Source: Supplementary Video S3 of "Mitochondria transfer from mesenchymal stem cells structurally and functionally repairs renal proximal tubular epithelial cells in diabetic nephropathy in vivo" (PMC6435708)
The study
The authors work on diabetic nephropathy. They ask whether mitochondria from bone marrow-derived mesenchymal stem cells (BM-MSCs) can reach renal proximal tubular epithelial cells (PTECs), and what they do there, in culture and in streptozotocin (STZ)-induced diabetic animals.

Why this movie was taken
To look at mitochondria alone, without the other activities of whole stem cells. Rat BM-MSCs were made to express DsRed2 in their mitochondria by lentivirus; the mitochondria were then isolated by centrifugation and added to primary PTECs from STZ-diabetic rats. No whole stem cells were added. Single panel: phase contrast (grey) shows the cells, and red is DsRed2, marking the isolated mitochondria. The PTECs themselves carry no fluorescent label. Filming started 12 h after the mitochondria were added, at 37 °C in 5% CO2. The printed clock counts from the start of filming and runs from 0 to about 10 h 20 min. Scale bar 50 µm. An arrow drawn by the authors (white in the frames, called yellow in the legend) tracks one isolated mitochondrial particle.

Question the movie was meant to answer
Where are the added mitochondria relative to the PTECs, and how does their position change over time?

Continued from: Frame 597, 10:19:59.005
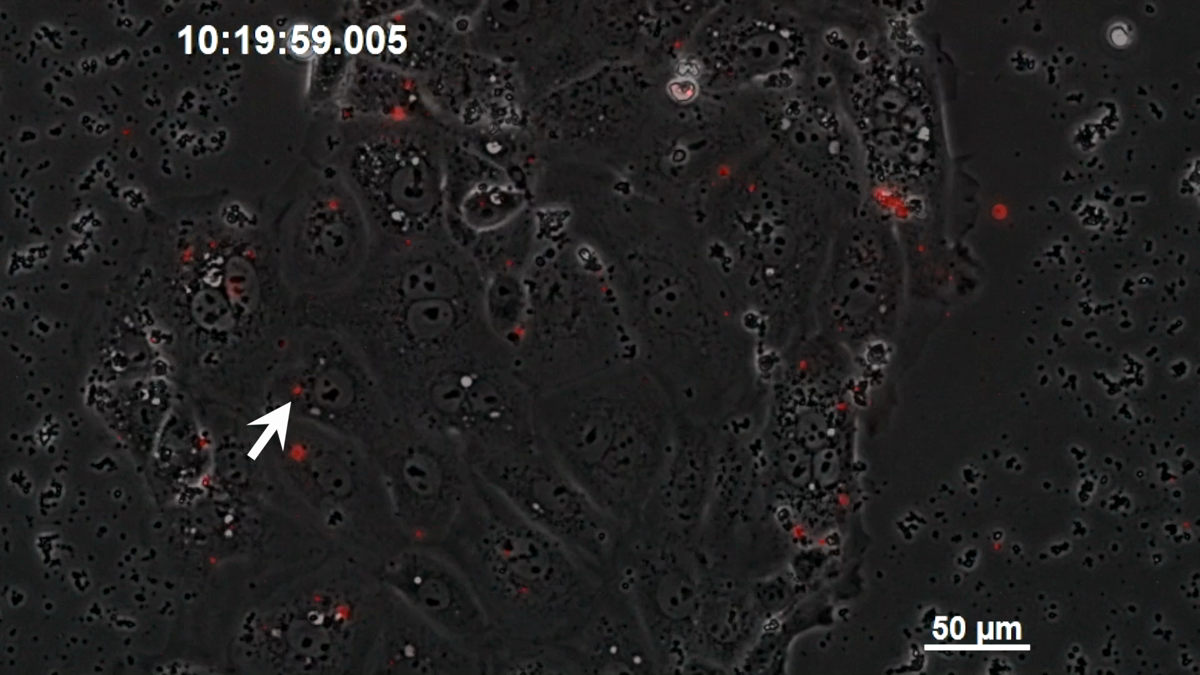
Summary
Isolated DsRed2 mitochondria reach the proximal tubular epithelium mainly by drifting in the medium. Some stick on contact; the cells then carry them as they crawl, spread and contract. At 0:00, 12 h after addition, most DsRed2 already lies over or beside the island. The arrowed particle, just outside, crosses onto it and slows sharply by 0:20. It then stays beside one nucleus, travelling about 150 µm with that cell by 7:30 and about 30 µm back by 8:40. Another particle is caught at the thin margin at 3:45 and a third over an interior cell at 6:50; both stay to the end. Several pass over without capture (about 3:00, 4:00–4:05, 10:05).

From about 3:50 the margin opens a notch, which closes by about 6:15 as neighbouring cells contract and move together. Clusters travel with them at about 1 µm/min, and particles fixed to the dish stay put. Spots mostly follow cell bodies rather than thin lamellae (6:15–7:30). At least three cells divide meanwhile (about 1:30, 3:10 and 9:30). At 10:20 the arrowed particle is about 17 µm from the nucleus. Actomyosin contraction and actin-driven spreading probably power these movements; endocytosis is probable but not shown.

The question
The movie answers this partly. It clearly shows mitochondria moving from medium onto the epithelium and then staying with it: compare the arrowed particle outside at 0:00, its arrest at 0:20, and the arrow beside a nucleus at 10:20. Its identity in the first 15 minutes, when it jumps up to 130 µm between frames, rests on the authors' arrow; from 0:15 to the end it can be followed at every five-minute step, including the hours without an arrow. Clusters moving with their cells between 3:50 and 6:15, against dish-fixed particles, show attachment to cells or enclosure within them.

The movie does not show whether they are inside. A flat overlay cannot separate cytoplasm, endosome and apical surface, and the final overlap with a nucleus (10:20) shows that limit. In another cell type, isolated mitochondria were engulfed within hours and gathered near the nucleus (PMC4190914), which makes uptake plausible here. It also cannot show that the mitochondria remain functional.

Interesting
1. Withdrawing cells leave ground strikingly free of debris (3:50, 7:30), including places littered at 0:00 before the cells crossed them. They may gather or engulf particles indiscriminately, so mitochondrial uptake might be general scavenging. Clearance is clear; its mechanism is uncertain. Offer inert beads alongside mitochondria, with megalin or actin inhibitors, and image in 3D.

2. DsRed2 is uneven: granule-rich margin cells hold large clusters, while some flat interior cells show little. Exposure, adhesion or endocytic activity could differ. The pattern is fairly clear, the cause unknown. Score uptake per cell under uniform delivery, with markers for lysosomes, megalin and stress.

3. One cell with an unusually large nucleus parts its chromosomes into four masses (1:55) yet cleaves into two daughters (2:20), leaving a DsRed2 spot with one; two other cells divide normally (3:20, 9:35). Several neighbours have paired or multiple nuclei. Tubular cells are known to become polyploid after acute kidney injury (PMC9532438), and multipolar division of such cells could produce unequal or multinucleate daughters. The four masses are clear; their origin and unequal inheritance of captured cargo are tentative. Label DNA, centrosomes and membranes, follow divisions, and compare with non-diabetic cells.

